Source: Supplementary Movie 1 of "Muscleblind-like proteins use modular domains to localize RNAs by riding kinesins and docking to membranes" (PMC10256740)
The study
The authors ask how MBNL proteins, which help place mRNAs within cells, themselves behave in the cytoplasm of neurons and myoblasts, and which parts of the protein are responsible.

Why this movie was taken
It is part of the first description of MBNL1 granules in living cells. Primary mouse cortical neurons (from E17 embryos) were transfected by magnetofection at 7 days in vitro with EGFP-tagged MBNL1, treated with BDNF and imaged the next day by widefield fluorescence with a 60x objective. Two panels: left, the 40 kDa isoform; right, the 41 kDa isoform; both lack exon 5, which carries a nuclear localisation signal. Contrast is inverted, so EGFP-MBNL1 signal is dark on a light background. Blue lines are particle-track overlays added by the authors, not fluorescence. The methods give one image every 260 ms (200 ms exposure) for 1-2 min; this file has 33 frames, no printed clock, and may be an excerpt. Playback is 24 frames per second. Scale bars 5 µm. Whether each process is an axon or a dendrite is not stated.

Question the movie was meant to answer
How do cytoplasmic granules of these two MBNL1 isoforms behave over time in live neurons?

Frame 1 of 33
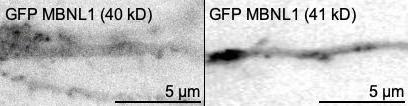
MBNL1 is an RNA-binding protein that uses zinc fingers to grip mRNAs. In the nucleus it regulates splicing; in the cytoplasm it helps place mRNAs far from the cell body, where they can be translated locally. Both isoforms here lack the exon 5 nuclear localisation signal, which favours their presence in the neurites. In other neurons, RNA granules are hauled along microtubules by kinesin and dynein, often in bursts between long pauses, or they jiggle in place when tethered or confined. Frames every 260 ms should separate directed runs from such jiggling.

At the start, EGFP-MBNL1 fills the neurites unevenly. The 40 kDa isoform forms a diffuse cytoplasmic pool with small puncta, crowded in the broad part of the thicker process and more scattered along the thin neurite beside it; these are probably ribonucleoprotein granules, blurred to about the optical limit. The 41 kDa isoform occupies a slender process with a few denser patches and one intense mass about 2 µm long. That mass is too large for a single typical transport granule and could be a cluster of granules, protein accumulated by overexpression, or a swelling of the neurite holding more cytoplasm. One frame cannot show which granules are moving, nor whether RNA is bound.

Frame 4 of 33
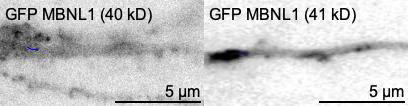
At least one 40 kDa MBNL1 granule is now being followed on a directed path. In the crowded broad part of the process, the authors' track lengthens at each step along the neurite axis, toward the thinner part, to about 0.6 µm. If consecutive frames are 260 ms apart, that is roughly 0.8 µm/s, within the range of kinesin- or dynein-driven transport in other neurons. The granule itself barely stands out from the diffuse pool, and three steps are too few to exclude a chance diffusive run. The darkest puncta nearby and those in the thin neurite stay essentially in place, so they are probably tethered, paused or confined.

The 41 kDa mass does not travel, but a track appears at its end facing the slender process, where the signal now extends slightly further. A granule may be leaving this accumulation, though the overlay darkens the same spot. Motor identity and polarity remain unknown.

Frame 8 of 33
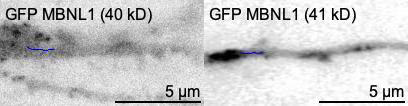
The 41 kDa granule has now left the accumulation, and both isoforms are moving by sustained, directed transport. Its track extends away from the mass to about 1.4 µm without reversing, while the signal bridging the mass to the process recedes, consistent with a small cargo detaching. It advances unevenly, with steps of roughly 0.15–0.35 µm, but does not stop. Brief changes in motor engagement or drag could explain this, though differences this small may be localisation error. The small punctum just ahead stays put, so the whole neurite is not sliding.

The 40 kDa granule continues toward the thinner part more steadily, reaching about 1.6 µm from its starting point. At the stated interval it averages roughly 0.85 µm/s, and the 41 kDa granule about 1 µm/s since it emerged near frame 3. Continued one-way movement makes chance diffusion less likely and supports microtubule motors, though neither motor nor RNA is visible. Neighbouring 40 kDa puncta remain largely in place, so nearby granules differ in mobility.

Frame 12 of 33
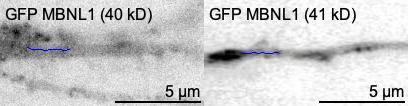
Both granules keep travelling away from where they started, and the 41 kDa granule now passes a stationary MBNL1 punctum without stopping or visibly merging with it. That punctum stays beside the track, next to a short side bump of the neurite, while a dense spot at the track tip moves on toward the next patch. The two may differ in motor engagement or tethering, or lie on separate microtubules; widefield blur would hide brief contact.

The 41 kDa track reaches about 2.3 µm, still in uneven steps and with no full stop. The 40 kDa granule reaches about 2.5 µm, leaving the crowded region as its steps lengthen slightly. Less crowding could ease its passage, but such small differences could be localisation error. At the stated interval they average roughly 0.9 µm/s for the 40 kDa granule and 1 µm/s for the 41 kDa one since it emerged, too close for one granule each to suggest an isoform difference. Most other 40 kDa puncta stay in place.

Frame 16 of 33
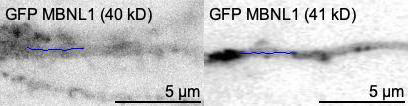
The 41 kDa granule has crossed the sparse stretch of neurite and is entering the next MBNL1-rich patch, still under directed transport. It covers about 1 µm in this interval, with a long first step and then shorter ones of about 0.2–0.3 µm. That slowing could reflect crowding at the patch, but it lies within the step-to-step variation seen earlier. The patch stays in place while its internal texture shifts from frame to frame, so several granules may be jostling inside it; blur prevents telling whether the newcomer docks or passes through.

The 40 kDa granule, barely distinguishable at its track tip, advances about 0.8 µm into the fainter, thinner stretch, alternating shorter and longer steps. Its steps no longer lengthen, which weakens my suggestion that reduced crowding sped it up. Both granules are now about 3.3 µm from their starting points without reversing, roughly 0.85 µm/s for the 40 kDa granule and just under 1 µm/s for the 41 kDa one, which set off slightly later, while most neighbouring puncta stay put.

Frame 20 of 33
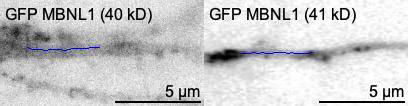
The 41 kDa granule keeps moving inside the MBNL1-rich patch rather than docking at its edge. After one short step of about 0.1 µm on entering, it resumes even steps of 0.25–0.3 µm, so crowding here is not enough to hold it, and the slowing I noted earlier was brief. A dense spot wider than the track line advances with its tip along one side of the patch, while the patch's darkest punctum stays put on the other side, just ahead. The granule is probably still engaged with a microtubule that skirts this resident material, although blur cannot exclude exchange between them.

The 40 kDa granule adds about 0.9 µm and is nearing the next diffuse, MBNL1-rich stretch, still alternating shorter and longer steps. Both tracks now span roughly 4.2 µm without reversing, and average speeds remain about 0.85 µm/s for the 40 kDa granule and 0.95 µm/s for the 41 kDa one at the stated interval. Such persistence over several micrometres further disfavours diffusion, while most surrounding puncta remain in place.

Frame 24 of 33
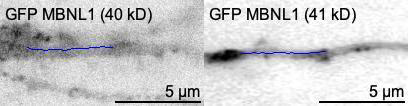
The 41 kDa granule now draws level with the patch's darkest punctum without being captured, which supports my earlier suggestion that it skirts this resident material. By the end of the interval they lie side by side as two distinct spots about 0.4–0.5 µm apart across the neurite, the punctum unmoved. The punctum has nevertheless gained signal, by about 15% since the start, while the large mass bleaches slightly. Because the rise began before the granule arrived, MBNL1 gathering from within the patch, or a small focus change, is likelier than delivery by the visitor. The granule's path also veers slightly along the bend of the process, as expected if it follows a microtubule that curves with the neurite. One step shortens to about 0.1 µm before movement resumes.

The 40 kDa granule almost halts for one frame, then takes progressively longer steps and reaches the edge of the next MBNL1-rich stretch. A motor stalling and re-engaging would fit, as would localisation error. Both granules advance about 0.75 µm, slightly less than before, and now span roughly 5 µm without reversing. Most neighbouring granules still stay in place.

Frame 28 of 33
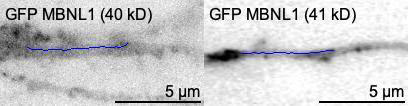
The 41 kDa granule nearly stalls beside the patch's resident punctum, then pulls away. It creeps less than 0.1 µm per frame for about two frames, roughly half a second at the stated interval, before steps of 0.15–0.2 µm carry it past the punctum and along the bend into the next stretch of neurite. I wrote earlier that it drew level without being captured; it was probably slowed there, by transient tethering, crowding or the bend itself, but not held. The punctum never moves, its signal flickers without a lasting jump as the granule departs, and the two spots stay separate, so there is no sign of fusion.

The 40 kDa granule also hesitates for one frame at the edge of its MBNL1-rich stretch, then covers about 0.7 µm in two steps, the last veering sideways by about 0.2 µm. It could be switching microtubules or sidestepping an obstacle, or be mislocalised in the diffuse signal.

It advances about 0.9 µm against 0.5 µm for the 41 kDa granule, but one granule each cannot show an isoform difference.

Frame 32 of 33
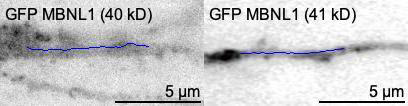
Both MBNL1 granules are still being carried forward, the 40 kDa one now clearly faster. It covers about 1.2 µm, roughly 1.2 µm/s at the stated interval, while its path drifts back toward its former line along the neurite. That return makes a brief detour around an obstacle, or mislocalisation in the diffuse signal, likelier than a lasting microtubule switch.

The 41 kDa granule leaves the patch's resident punctum about 1 µm behind, moving 0.1–0.2 µm per frame, then almost stops in the last frame, short of the next stationary punctum. One short step cannot establish a pause.

The tracks now span about 7.1 and 6.1 µm without reversing, averaging roughly 0.9 µm/s for the 40 kDa granule and 0.8 µm/s for the 41 kDa one since it emerged. Such runs strongly support motor-driven transport by both isoforms, yet most neighbouring 40 kDa puncta have barely moved. These tracks were selected by the authors, so they do not reveal how common such runs are, and neither motors nor RNA are visible.

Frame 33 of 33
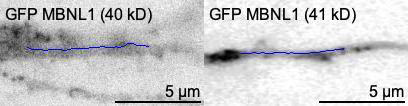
Neither MBNL1 granule can be shown to advance in this last frame, although the surrounding signal has changed, so this is a new exposure. The 41 kDa granule itself is still visible as a dense spot at the end of its track, and its leading edge has not passed it. Its near-stop in the previous frame therefore continues, giving about half a second of little or no progress, short of the next resident granules; a motor stall, brief tethering or detachment would all fit, and the movie ends too soon to tell which. The 40 kDa granule cannot be told from the diffuse signal ahead of its track, so there the unchanged track may mean only that tracking ended.

The two stationary 41 kDa spots ahead of the track, about 0.6 µm apart, remain in place as they have since the start, and are probably two neighbouring resident granules.

Over about 8 s at the stated interval, each isoform thus provides one granule making a persistent run of 6–7 µm with brief hesitations, among largely stationary neighbours. This fits motor-driven transport of a mobile subset, with the rest paused or tethered, but the direction relative to the cell body and any RNA cargo remain unknown.

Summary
MBNL1 binds mRNAs and helps position them in the cytoplasm. In these neurites both isoforms form a diffuse or patchy pool with small granules, probably ribonucleoprotein particles, and one tracked granule per isoform travels along the neurite. Times assume 260 ms per frame.

By about 0.8 s (frame 4) a 40 kDa granule is moving along the process toward its thinner part, and by 1.8 s (frame 8) a 41 kDa granule has apparently left a dense accumulation about 2 µm long. The 41 kDa granule passes a stationary punctum by 2.9 s, is inside an MBNL1-rich patch by 4.9 s, slows beside the patch's resident punctum at about 6–7 s, then continues until it nearly stops in the last two frames. The 40 kDa granule hesitates briefly, sidesteps near 7 s and speeds up. By 8.1 s they have covered about 7.1 and 6.1 µm without clear reversal, averaging roughly 0.9 and 0.8 µm/s. Such runs fit microtubule motors; β-actin mRNA runs in hippocampal dendrites at about 1 µm/s (PMC9804286). The clearest resident puncta stay within about 0.1 µm of their positions for the whole movie, so they are probably anchored, paused or tightly confined.

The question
The movie answers the question partly. It shows that granules of both isoforms can make sustained, directed runs of several micrometres with brief hesitations (frames 4 to 32; compare 8, 20 and 28), while many neighbours stay nearly stationary throughout. In frame 33 the 41 kDa granule is still visible at its track end without advancing; for the 40 kDa granule tracking may simply have ended. The 40 kDa granule is faint, so its path rests largely on the authors' track, although averaging frames shows a weak spot moving with the track's leading end; the 41 kDa granule is seen directly through most of its run. One selected granule per isoform cannot establish the mobile fraction or an isoform difference. Direction relative to the cell body, motor identity and RNA cargo are not shown. In hippocampal axons cytoplasmic MBNL1 moves both ways or stays still, and it binds the dynein light chain DYNLL2 independently of RNA (PMC10018927), so motion alone does not prove that a granule carries RNA.

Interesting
First, mobile and stationary MBNL1 granules coexist within a few micrometres in the same neurite. They may differ in motor recruitment, anchoring or RNA cargo. I am confident of the difference over 8 s, not of its cause. In other neurons about half of reporter mRNA granules stay put for a minute, fewer over ten minutes (PMC6639396), so longer two-colour imaging with labelled mRNA, plus nocodazole or kinesin and dynein inhibition, would test it.

Second, the 41 kDa granule slows beside a resident punctum at a bend, then leaves as a separate spot (frames 24 to 32). This could be transient tethering, crowding or a microtubule junction. The resident punctum gains about 15% in signal over the movie while the large mass bleaches, but the rise starts before the granule arrives and shows no jump when it leaves. It may be gathering MBNL1 from its patch, or shifting slightly in focus. Confidence is low to moderate, from one event. Many such encounters, imaged at higher resolution with labelled microtubules, could separate these; photoconverting one granule would reveal exchange.

Third, the 41 kDa granule seems to emerge from the large accumulation, which remains in place. The mass could be a granule reservoir, an overexpression aggregate or a cytoplasm-filled swelling. Confidence in departure is moderate, in its meaning low. Photoconverting the mass, a volume-filling marker and endogenous tagging would discriminate.

